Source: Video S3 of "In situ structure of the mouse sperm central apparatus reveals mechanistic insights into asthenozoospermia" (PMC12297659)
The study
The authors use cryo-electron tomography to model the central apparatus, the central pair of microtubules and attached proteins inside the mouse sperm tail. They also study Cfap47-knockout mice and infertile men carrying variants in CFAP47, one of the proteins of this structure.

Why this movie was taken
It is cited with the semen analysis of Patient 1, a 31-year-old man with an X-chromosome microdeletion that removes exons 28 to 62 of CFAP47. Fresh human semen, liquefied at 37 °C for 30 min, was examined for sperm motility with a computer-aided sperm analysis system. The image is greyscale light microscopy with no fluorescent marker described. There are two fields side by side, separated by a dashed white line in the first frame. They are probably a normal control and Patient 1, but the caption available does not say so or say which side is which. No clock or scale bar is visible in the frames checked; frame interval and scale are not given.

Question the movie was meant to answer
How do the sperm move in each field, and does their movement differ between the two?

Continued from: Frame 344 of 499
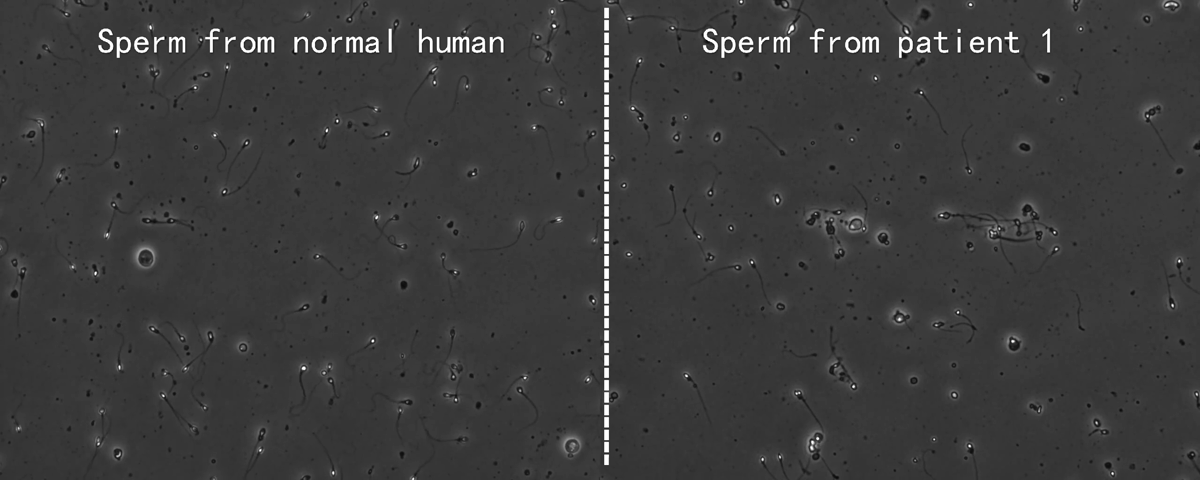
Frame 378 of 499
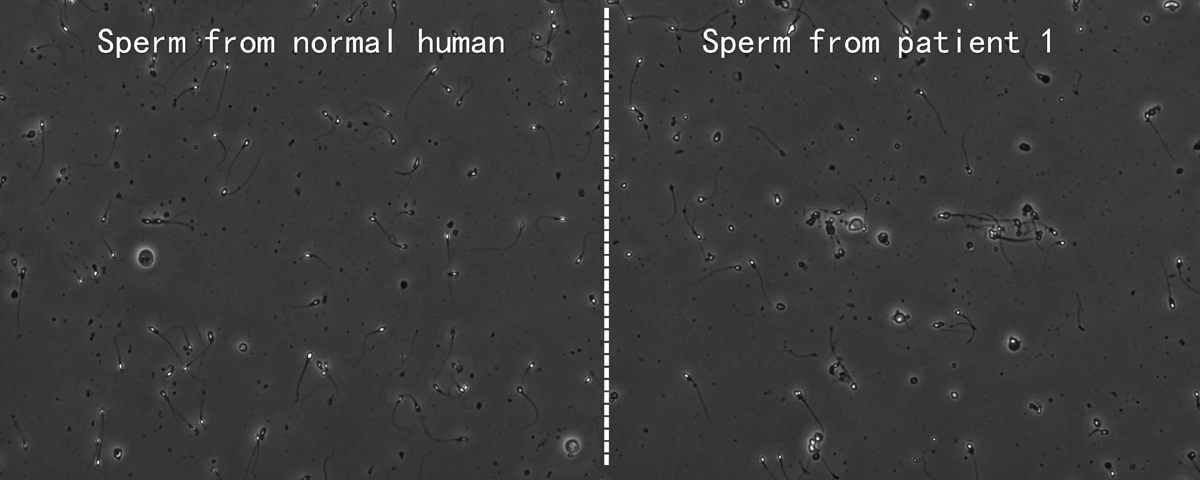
Control sperm are still gaining ground by re-forming their tail bends, and the clearest run comes from the sperm just freed, which starts with its tail still across the bright, transverse-lying head that held it. It pulls steadily away headfirst, widening the gap to several head lengths with its tail fairly straight behind, while that neighbour stays put; the overlap was therefore no lasting attachment. The dark-headed sperm likewise draws farther from the looped pair, which remains in place, as expected if tethered. Toward the lower part of the control field, two bright heads converge until they touch, probably because their courses intersect. Another sperm there advances, then slows while its tail arches more deeply, so continued bending yields less thrust.

In the patient's field, the active sperm beside the tangle moves about two head lengths along its usual diagonal, and the one nearer the control field covers the same distance round its circle. With every other tail unchanged, residual motility remains confined to these two cells.

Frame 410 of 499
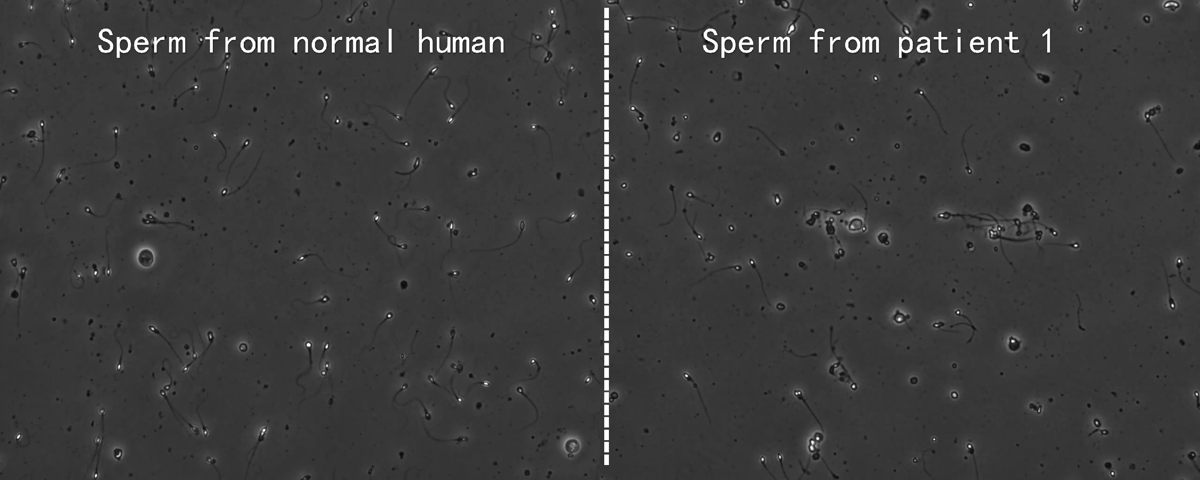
Control sperm are still turning renewed tail bends into travel, and most of their encounters are brief. The two bright heads that met low in the field draw apart as one swims on, which supports crossing paths over adhesion. The sperm that left the transverse-lying head keeps climbing, its tail bowing and straightening, until its head reaches two dark particles; this has not stopped it so far. The dark-headed sperm also continues away from the looped pair, which stays put. Another advances, then swings its head back as its tail hooks and gains almost nothing, so active bending can redirect a cell without carrying it far, probably because the beat became one-sided.

In the patient's field, the active sperm beside the tangle moves outward by about two head lengths, the same as in the last interval. The one nearer the control field shifts about as far, turning along its circle as its tail straightens. Dynein-driven thrust therefore persists steadily in these two, while the other patient sperm keep position and tail shape.

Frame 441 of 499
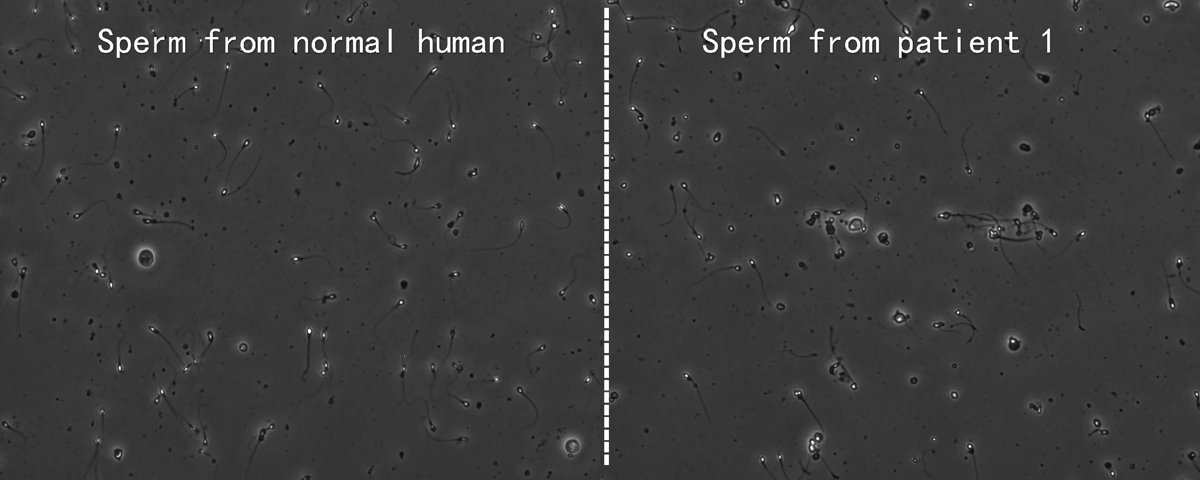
Control sperm are still turning re-formed tail bends into thrust, even where something slows them. The one I followed to the two dark particles first nearly stalls, then squeezes between or past them and edges a head length or two beyond, so contact cost it speed without stopping its beat. The dark-headed sperm continues away from the looped pair, whose head again rocks and returns. Two sperm travel in single file and two others side by side, probably on matching headings, since nothing shows they are attached. Another rocks its head up and down as its tail rebends, netting an advance until it reaches the large-headed hooked sperm, which stays rigid.

In the patient's field, the sperm beside the tangle moves outward diagonally by about two head lengths, and the one nearer the control field goes as far round the side of its circle away from the tangle. Both flagella retain working dyneins, but every other patient sperm keeps its position and tail shape.

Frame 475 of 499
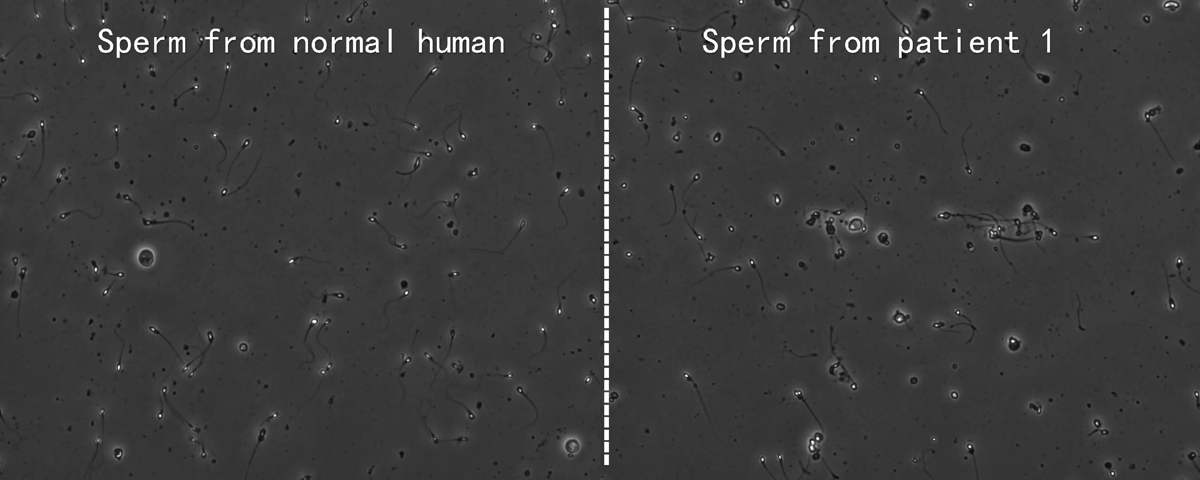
Control sperm are still converting alternating tail bends into thrust. The one that squeezed past the two dark particles climbs about two head lengths clear of them, and the dark-headed sperm that came from the looped pair swims across until their heads nearly meet, so their courses probably just intersect. The sperm that reached the large-headed hooked sperm rocks up and down but slips past it, so that contact did not trap it either. Another nears a dark particle, slows, and veers aside while its tail keeps rebending, as expected if its motor is running and the obstacle limits its gain. The looped pair stays in place, still apparently tethered.

In the patient's field, the sperm beside the tangle continues outward by about two head lengths, and the one nearer the control field advances at least as far while its tail rebends, repeating the arc it swam around frames 202–251. These persistent paths strengthen the case for residual dynein-driven motility. All other patient sperm keep position and tail shape, so the severe loss remains in the fraction that swims.

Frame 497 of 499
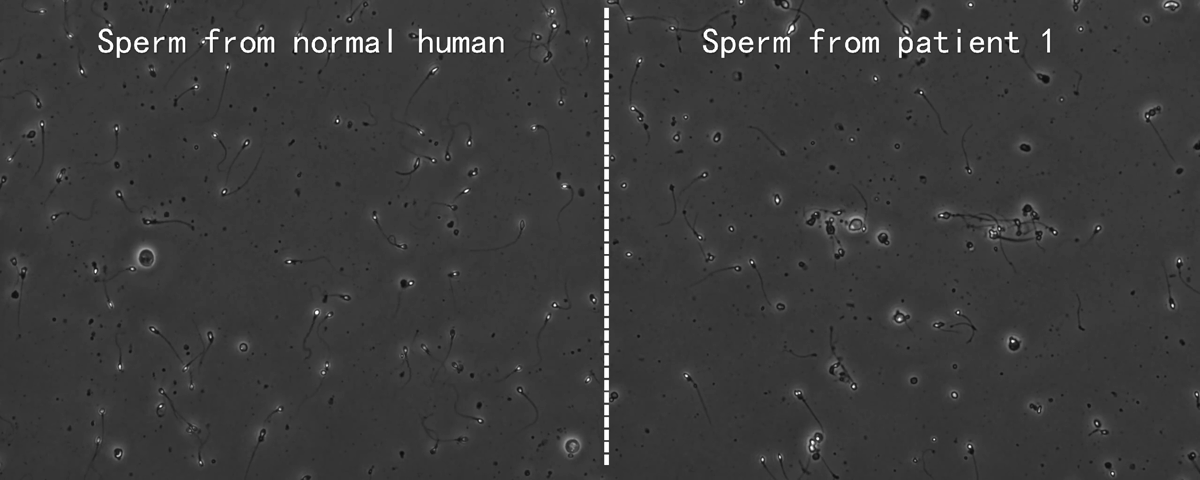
Control sperm are still turning rebending into headway as the movie ends. The one that cleared the two dark particles climbs a little farther and separates from the sperm it nearly met, supporting crossing courses. The sperm slowed by another dark particle slides from beneath it round to its side as its tail re-forms. Not every active tail propels: an enlarged-headed sperm relaxes a kinked tail into a smooth arc while its head stays put, so that head is probably stuck. The looped pair's head again rocks in place.

In the patient's field, the sperm beside the tangle turns and gains about a head length, and the one nearer the control field shifts similarly. Nearly all others remain unchanged. Motility is thus sharply reduced but not abolished, consistent with poor dynein coordination when CFAP47 is disrupted. The few swimmers show that some flagella can still generate thrust; one field cannot exclude cell death or low ATP among the still majority.

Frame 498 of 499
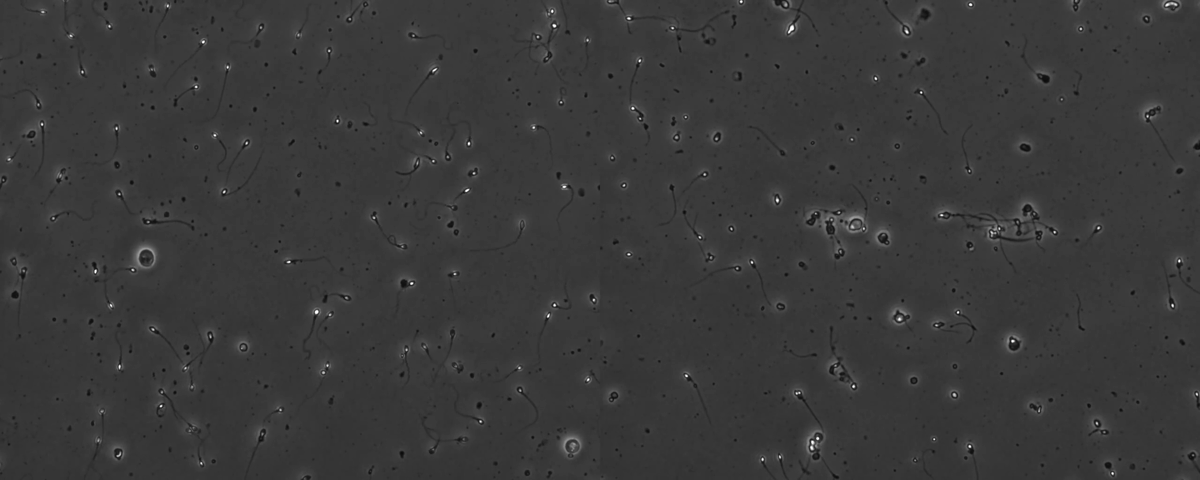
Neither population visibly changes between these adjacent frames: even the control sperm that have been swimming keep their head positions and tail curves almost exactly, and the looped pair stays put. This is too short an interval to judge motility, because a beating flagellum and an immotile one look alike when almost no bending has accumulated. It does not mean that control dyneins have stopped, and the patient's still sperm cannot be scored from this pair either.

The labels and divider have gone, with no accompanying change in the cells. The contrast therefore rests on the longer intervals: many control sperm re-formed bends and travelled, while only a few patient sperm did. That fits impaired dynein coordination when CFAP47 is disrupted, with residual motility in a few cells, though the movie cannot separate this from cell death or low ATP among the still majority.

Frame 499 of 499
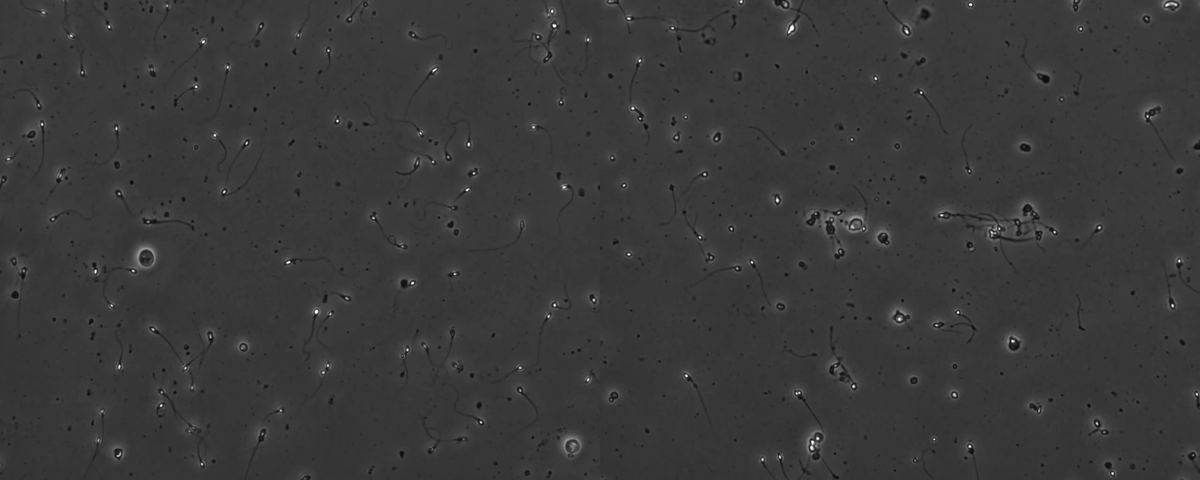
Neither the control nor the patient's sperm visibly change in this last single-frame step. Heads, tail curves and the looped pair all match the previous frame, including in control sperm that had been swimming. A flagellum needs longer than this to build up a detectable bend, so the stillness says nothing about whether its dyneins are working.

The answer therefore still rests on the longer intervals, in which many control sperm re-formed their bends and travelled, while only a few of the patient's did. Disrupted CFAP47 probably leaves the central apparatus less able to coordinate dynein, but this movie shows swimming behaviour, not the axoneme itself. A viability stain would show whether the patient's still sperm are alive, and ATP measurements could test for an energy shortage.

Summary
Sperm swim by passing bends along a flagellum, in which ATP-driven dyneins slide neighbouring doublet microtubules. In other sperm and cilia, the central apparatus, which includes CFAP47, helps coordinate those dyneins. Both men's sperm had assembled tails (frame 1); labels identified the fields by frame 33.

From then until frame 497, roughly thirty control heads were travelling at any one time, with a to-and-fro head swing about every 20 frames in those with a regular rhythm. Some were stalled by obstacles and later freed (frames 251–344), yet others stayed still throughout. Almost all of the patient's roughly forty visible sperm kept position and tail shape, apart from slow shifts, with no beat.

Two patient sperm were clear exceptions, and both swam throughout. One ran from below the tangle to beyond its outer end by frame 499, a nearly straight journey of two to three sperm lengths. The other, nearer the control field, swam in a circle about half a sperm length across, closing its first lap by about frame 310 and completing nearly two. Both moved along their paths as fast as the typical control swimmer. Frames 497–499 were too close together to judge motility.

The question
Many control sperm swim with renewed flagellar bends, whereas the patient's sperm are stationary except for two. The movie clearly shows that difference: compare frames 1, 153, 278, 410 and 499, in which control positions are repeatedly reshuffled while most patient sperm stay fixed. What falls in the patient's field is the fraction that moves; the two that move are not slower.

It answers only partly beyond that. There is no time or distance scale for true speed, one field per man cannot give a reliable percentage, and nothing separates living immotile sperm from dead ones. Poor dynein coordination fits the deletion but is inferred, because neither CFAP47 nor the axoneme is seen.

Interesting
1. The loss looks all-or-none: two patient flagella keep pace with the controls while the rest show no beat even in place. I am confident of the paths, but two cells cannot show why. Some flagella may have assembled a working central apparatus without full CFAP47, or the still cells may be dead or short of ATP. The circling one probably has an asymmetric, nearly planar beat, as in circling sperm elsewhere [PMC8249298], but a few control sperm also loop, so circling need not come from CFAP47 loss. High-speed waveform imaging of many patient sperm with a viability stain, followed by axonemal imaging, could test this.

2. Many stationary patient sperm have long tails, but these look shorter than those of still control sperm: about three-quarters of the length among a dozen or so traced in each field. Faint tips, the small sample and possibly unequal magnification make this tentative. Absent, short and coiled flagella with disorganised axonemes were reported in two other men with a CFAP47 missense variant [PMC10326514], so assembly as well as beating may suffer. Scaled tail measurements and electron microscopy could test it; ATP-reactivation of demembranated sperm would help separate energy shortage from axonemal failure.

3. One control sperm kept bending its tail for about 50 frames while its head was held against a stationary sperm, then swam away (about frames 264–344). Head tracking alone could therefore miss working motors. I am fairly confident of this here, though not of its frequency. The still patient sperm show no tail movement at the beat rhythm, whereas held control sperm do, so few of them are likely to be hidden beaters; faster imaging could exclude very small beats.

